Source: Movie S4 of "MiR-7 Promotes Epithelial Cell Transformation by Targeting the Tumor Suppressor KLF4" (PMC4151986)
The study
The authors make stable clones of two human epithelial cell lines, HaCaT (skin keratinocytes) and A549 (lung alveolar adenocarcinoma), carrying an empty vector, miR-7, or miR-7 plus KLF4, and test their growth, movement and tumour formation.

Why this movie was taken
It is the empty-vector (pcDNA) control for the A549 wound-healing assay; a companion movie shows an A549 clone overexpressing miR-7. Cells were grown to full confluence and the layer was scratched with a plastic pipette tip. The movie was recorded on a Nikon TE300 inverted microscope. It is a single greyscale panel of 512 by 512 pixels, apparently transmitted light, with no fluorescent marker described. No clock or scale bar is visible in the frames supplied, and the frame interval and total duration are not stated. The file has 398 frames, of which about 182 are distinct, so some are repeats.

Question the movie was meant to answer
In control A549 cells, what happens to the scratched area and the cells at its edges over time?

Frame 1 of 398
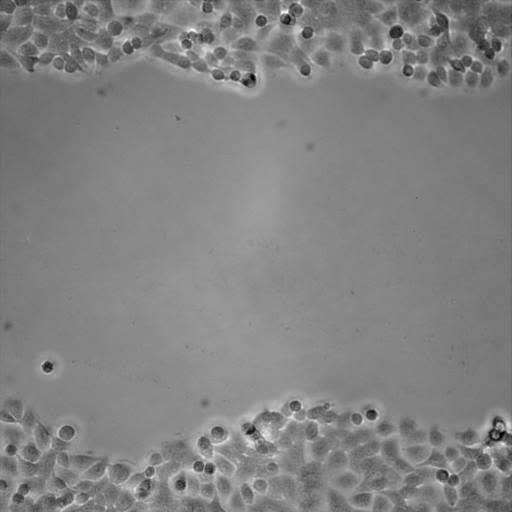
Two sheets of A549 cells, a line from human lung adenocarcinoma, face each other across a strip of bare substrate left by the pipette tip. Within each sheet the cells hold their neighbours through junctions and grip the dish through integrin adhesions. In epithelial layers generally, losing neighbours on one side lets edge cells activate Rac and Arp2/3-driven actin assembly, push out lamellipodia, and pull on new adhesions. Cells behind may follow through intact junctions, while division adds cells. A549 cells often keep looser contacts than normal epithelium, so the edge may advance unevenly. As the empty-vector control, these cells set the baseline closure against which the miR-7 clone is judged.

At present the system looks freshly wounded, with little sign of migration. The gap is empty apart from one rounded cell, probably dislodged by the scratch, and no broad lamellipodia are evident at either margin. Behind the margins the cells remain packed and polygonal, but many along the edge are rounded, and one stretch of the lower margin looks heaped up, probably where the tip tore or folded the sheet. Some round, refractile cells deeper in the layer could be mitotic, loosely attached or dying; a single frame cannot distinguish these.

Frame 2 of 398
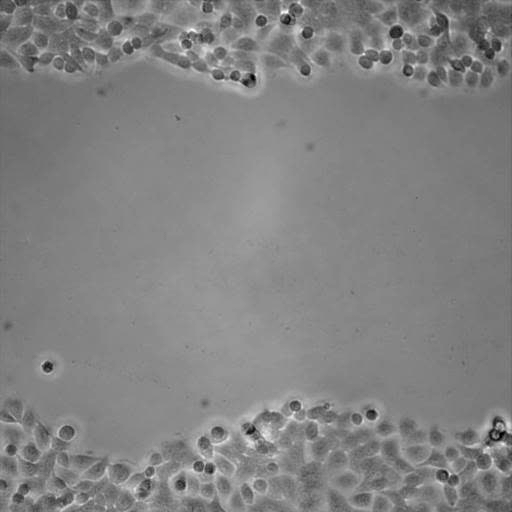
The A549 layer shows no biological change here, because this is the same moment shown a second time: both wound margins, the rounded cells along them and the lone cell in the gap are identical down to their shapes. No lamellipodium has appeared at either edge, including along the heaped stretch of the lower margin.

The lack of change therefore says nothing about how quickly the cells respond to the scratch. Actin and adhesion remodelling may already be under way at the edge, but transmitted light would not show it until protrusions form. The frame 1 layout remains the starting point for measuring closure.

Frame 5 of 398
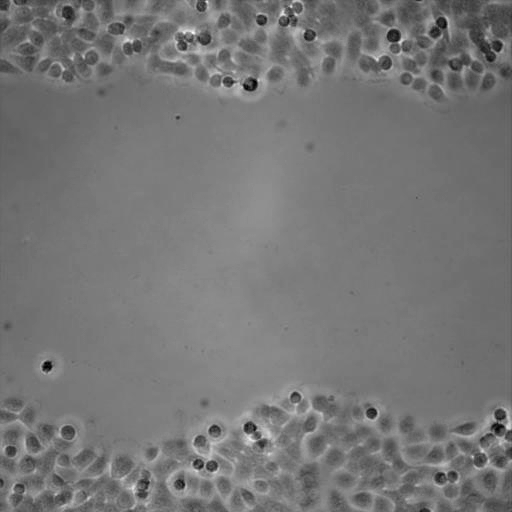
The A549 margins are relaxing and re-spreading after the scratch, and edge cells are putting out their first lamellipodia. Along the lower edge, the heaped stretch has flattened into a more even sheet, which supports the idea that the tip folded or loosened it. A rounded cell on that margin is no longer distinct and has probably spread, while the dark clump farther along has settled into separate round cells. Nearby, an edge cell has become tapered, its point lying along the margin rather than into the gap. On the upper edge, some rounded cells have also flattened. These changes probably reflect renewed integrin adhesion and actin-driven spreading, though a small focus shift may exaggerate the smoothing.

Both fronts have moved forward by about a quarter to a third of a cell diameter. A thin, curved outline now lies ahead of one upper edge cell, and similar faint arcs lie in front of the recessed part of the lower margin, where bare substrate lay before; these are probably the rims of thin lamellipodia, so crawling may have begun. Spreading and elastic relaxation could still account for much of the advance. The isolated cell in the gap remains compact and in place, so it may be non-viable.

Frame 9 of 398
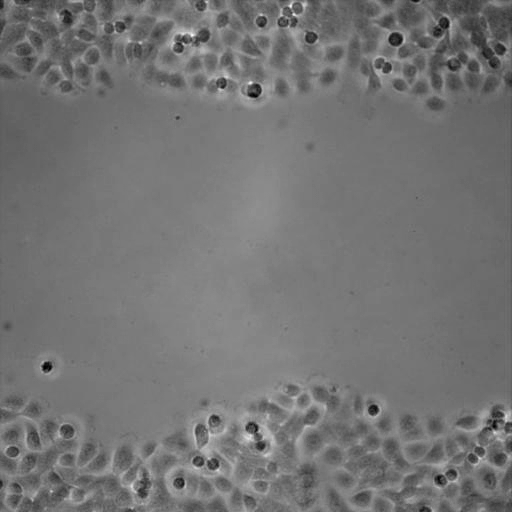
The A549 sheet is now both advancing and dividing. Both fronts have moved forward by roughly a fraction of a cell diameter, while the isolated cell and the marks in the gap stayed put, so the movement belongs to the cells. The crest of the lower margin now has a faint, irregular fringe, probably ruffling lamellipodia built by branched actin, and a rounded cell there has flattened. The tapered edge cell has become blunter and broader, so its earlier shape was not stable polarity. On the upper edge, one cell protrudes ahead of its neighbours, in keeping with loose contacts.

Frame 1's uncertainty about the round cells is partly resolved: behind both margins, single rounded or oval cells have been replaced by pairs of smaller round ones, probably completed divisions. An earlier pair in the upper sheet has flattened side by side, as daughters do when they rebuild adhesions. These divisions lie behind the edge, so the advance probably comes mainly from spreading and crawling so far.

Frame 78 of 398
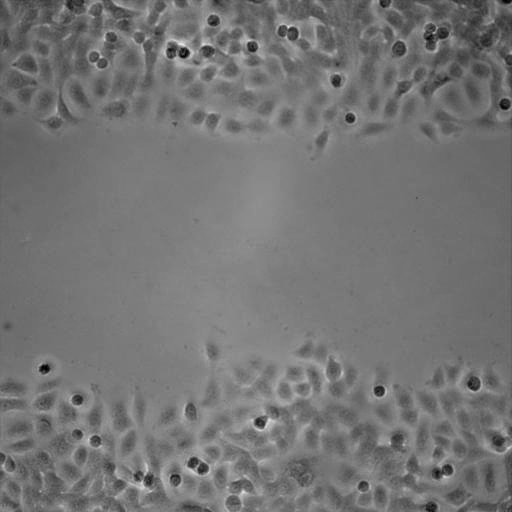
The control A549 layer is now closing the wound by sustained migration from both sides: each front has advanced about one to three cell diameters, and the gap has narrowed by roughly a quarter. This exceeds what elastic relaxation alone would explain. The lower sheet has partly filled its recessed stretch, where several edge cells are elongated toward the gap, probably from Rac-driven protrusion and traction on new integrin adhesions. Cells one to two rows behind have moved only a little over half as far as the fronts, and deeper cells less still, so the sheet is stretching and thinning as it advances, with followers probably pulled through junctions or crawling beneath neighbours.

Cells at the fronts also divide. The upper cell that led at frame 9 rounded up at the very edge and split into two daughters, which flattened again at the front. On the crest of the lower sheet an edge cell did the same, and just behind it a round cell with a dark central band, probably a metaphase plate, also divided. Other round pairs stay rounded in place, so those may be loosely attached or dying cells rather than daughters.

Cohesion is incomplete: one flat cell on the lower side runs well ahead, and a tapered cell on the upper edge has recently extended a process into the gap. The isolated rounded cell still has not spread.

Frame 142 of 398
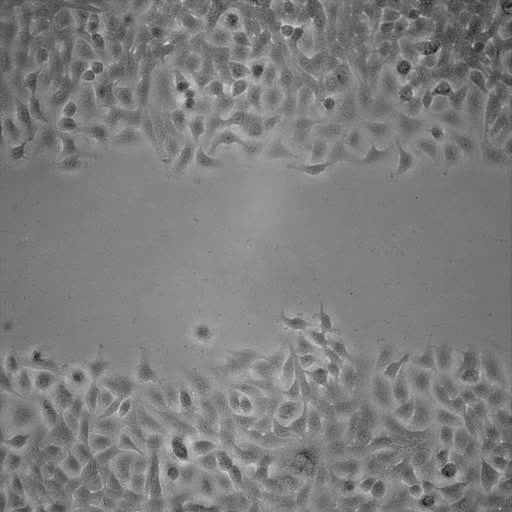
The control A549 layer keeps closing the wound from both sides, now with clearer loss of cohesion at the front and frequent division close to it. Each margin has advanced roughly another one to two cell diameters, and the gap has narrowed by about a further quarter. Along the upper edge, separate cells have become spindle-shaped or triangular with pointed processes, some lying along the margin, so protrusion is not uniformly aimed at the gap. The lower bulge has grown into a loose, finger-like group led by spiky cells, probably pulling on followers through stretched junctions.

Division feeds both structures. Near the upper margin three cells rounded up and split; one daughter from the division closest to the edge soon stretched into a spindle. In the lower bulge two neighbouring cells divided one after the other, and their daughters became angular as the finger formed. The finger's two leaders are probably themselves the sisters born on the crest before frame 78, since that pair stayed side by side at the edge before turning spiky. Migration still probably drives most of the closure.

The flat runaway cell of frame 78 has apparently lost its trailing link to the lower sheet. It spread a pointed protrusion, then rounded up again, so its adhesion is probably unstable, although mitotic rounding is possible. The lower sheet has now reached the old rounded cell in the gap.

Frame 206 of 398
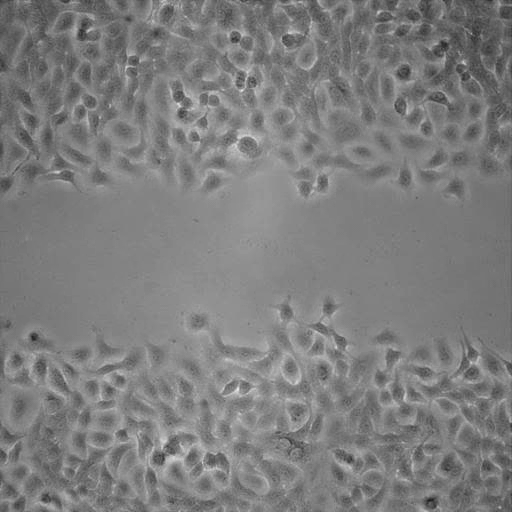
The control A549 layer is still closing the wound from both sides but more slowly: each front has advanced by about one cell diameter, the gap has narrowed by roughly a fifth, and closure per frame has dropped by about a third. Behind the upper front, cells have moved nearly as far as the edge itself, so that side advances much as one sheet. In the lower sheet most followers have moved only about half as far as the front, and the dark clump deeper in has hardly shifted; only some cells, such as a close pair behind the finger, kept pace. Followers there may be pulled weakly through junctions or crawl themselves. The pair has separated into two angular cells, probably daughters re-spreading.

The lower finger still leads with spiky cells but has gained little ground, and new pointed cells have appeared farther along that margin. The recess between the finger and the detached cell has filled fastest, and an edge cell there has stretched into a concave arc, suggesting contractile tension between anchored ends; in other epithelia concave edges favour actomyosin purse-string contraction over crawling (PMC12527913).

The detached cell re-elongated along the margin, then rounded again with little net travel and no division, so unstable adhesion now seems likelier than mitotic rounding. Behind the upper edge, a large cell has newly rounded up, perhaps entering mitosis or dying.

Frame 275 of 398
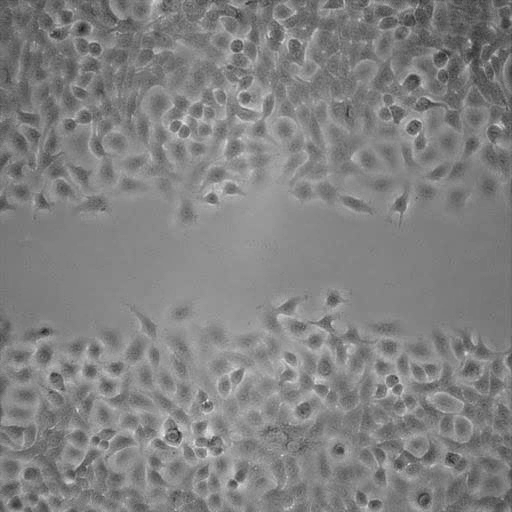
The control A549 layer keeps closing the wound from both sides, and the slowing seen at frame 206 continues. The gap has again narrowed by about a fifth, but of a smaller width, so closure per frame has fallen to about half its rate before frame 142. The upper front gained roughly a cell diameter and the lower about half that.

Along the lower margin, the finger's leaders have barely advanced, while cells have filled the recess beside them and the concave arc is gone. This weakens the idea that leaders pull the whole front; flank cells probably crawl on their own lamellipodia too. Nearby, an edge cell has extended a long pointed process into the gap. The detached cell has flattened again, and the following sheet has almost reached it. Spindle and tapered cells still lead parts of the upper edge.

Cells divide behind and at both fronts. The large rounded cell near the upper edge split within a few frames and its daughters flattened back into the layer, so it was mitotic rather than dying. Later, an elongated cell on the upper edge itself rounded up and divided; its daughters are the two compact cells now at that front. Behind the finger, a rounded cell split into two small daughters, which soon became angular as they re-spread. These divisions are clear, though too local to explain the advance.

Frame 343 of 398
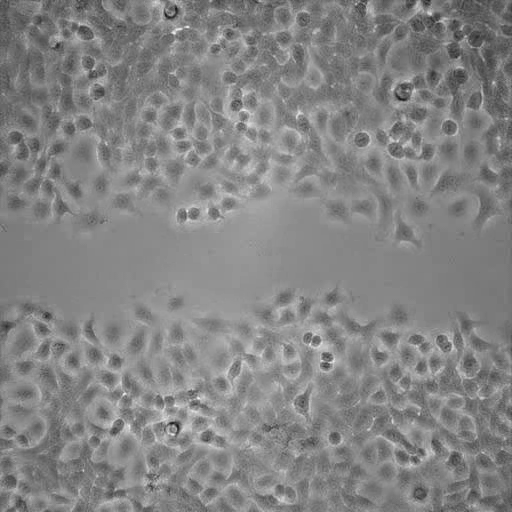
The control A549 layer is still closing the wound while a burst of mitosis runs close to both fronts. The gap has narrowed by roughly another fifth where the flanks advanced, but less at the lower finger, whose leaders have hardly moved.

Around and behind that finger about ten cells divided in turn. The latest were two neighbours that rounded up and each split into paired daughters; earlier, a cell directly behind the leaders, with a dark central band that was probably its metaphase plate, divided and its daughters flattened into the finger. At the upper margin a large rounded cell divided close behind the edge, and a flat cell that had led that front rounded up and split at the gap, forming part of the row of small rounded cells now there. Rounding probably reflects adhesion loss and cortical actomyosin tension, which would pause crawling until the daughters re-spread. The two latest pairs behind the finger separated along different axes, so these divisions show no shared orientation toward the gap.

Migration continues unevenly: a triangular cell on the upper edge has pushed about one cell diameter ahead, while the lower edge's long process has disappeared, probably retracted.

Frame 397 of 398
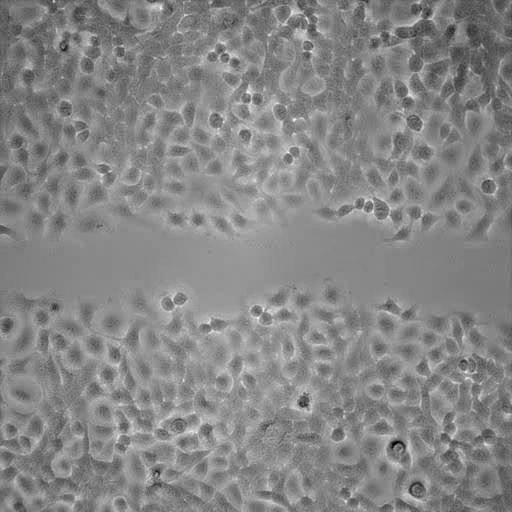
The control A549 layer is still closing its wound as recording ends, with the upper front now full of dividing cells. The gap has narrowed by roughly another quarter but remains open. The finger's leaders again hardly moved, while the upper recess and the flanks advanced.

On the upper edge, the triangular leader lost its process, rounded up and split in place, and at least five neighbours along and just behind that margin divided in turn, leaving a chain of small cells there. Being a leader evidently does not keep a cell out of mitosis. The earlier rounded row has flattened into angular cells, and the leader's daughters have spread again at the edge. On the lower edge, an elongated cell rounded and divided and its daughters quickly became pointed, so daughters can resume protrusion after mitosis, probably as integrin adhesions rebuild. The formerly detached cell rounded and split in two, showing that it was viable; its earlier rounding had ended without division. A cell beside the finger also rounded and divided.

Deeper in the lower sheet, a tapered cell abruptly retracted and became a dark, lobed, granular body, probably by apoptotic contraction and blebbing. Division thus adds cells at the edge while some are lost, but movement of existing cells probably still drives most of this baseline closure.

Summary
Losing neighbours on one side lets edge cells spread and crawl, probably through Rac-driven actin protrusion and traction on integrin adhesions, while cells behind follow. In this control A549 layer, scratch-damaged margins first flattened, re-spread and put out thin lamellipodia (frames 1–9). By frame 78 both fronts were migrating and the gap had narrowed by about a quarter. By frame 142 it had lost over two fifths of its width, spindle-shaped cells led parts of the upper edge and a finger had formed on the lower one. By frame 275 roughly a third remained; by frame 397, about a fifth to a quarter. Each interval closed a similar fraction, so absolute speed fell: closure per frame halved between frames 78–142 and 206–275 and slowed further afterwards. Cells divided behind and at the fronts throughout, from about frame 30, and most conspicuously after frame 275, when leaders themselves divided; one cell probably died by apoptosis. Movement probably drove most closure. Elapsed hours are unknown because the frame interval is not given.

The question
Control A549 cells progressively close the scratch from both sides but do not finish before recording ends. Frames 1, 142, 275 and 397 show this clearly, and the kymograph shows the lower front advancing with only a pause around frames 220–300. Edge cells re-spread, elongate and extend processes, and some run ahead or detach, yet the layers behind stay largely continuous. Margin cells round up, divide and rejoin the front both early (frames 22–43) and late (frames 343–397). The movie therefore answers the descriptive question clearly. It answers mechanism only partly, because migration and proliferation are not separated. It cannot by itself show any miR-7 effect: in the companion miR-7 movie the gap is nearly closed by frame 275, but it began only about 70% as wide, and neither movie gives a time scale or scale bar.

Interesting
1. The lower finger's leaders, probably sisters from a division on the crest near frame 48, slowed after about frame 160 and nearly stalled after frame 206 while the recess beside them filled, straightening the front by frame 397. Flank cells may crawl independently, or tension from followers may restrain leaders. The pattern is fairly certain, the cause is not. Traction-force microscopy and laser ablation of leaders would test this.

2. Early on (frames 9–78) cells a row or two behind either front moved a little over half as far as the edge, and deeper cells a quarter to a third as far. Behind the upper front this gradient had largely gone by frames 275–343, when edge and followers moved about equally, while overall closure had slowed to about a third of its early rate. The sheet may first stretch and thin, then advance as a unit limited by crowding or recovering junctions. Confidence is moderate. Velocity mapping with nuclear and E-cadherin markers would test this.

3. The detached cell rounded and re-spread before finally dividing between frames 386 and 394, and leading cells at both fronts divided and then resumed protrusion. Unstable adhesion may therefore coexist with cycling in front cells, and leading does not exclude mitosis. The divisions and the detached cell's identity are fairly certain. FUCCI and paxillin reporters would link rounding to cell cycle or adhesion; blocking division would measure its contribution to closure.

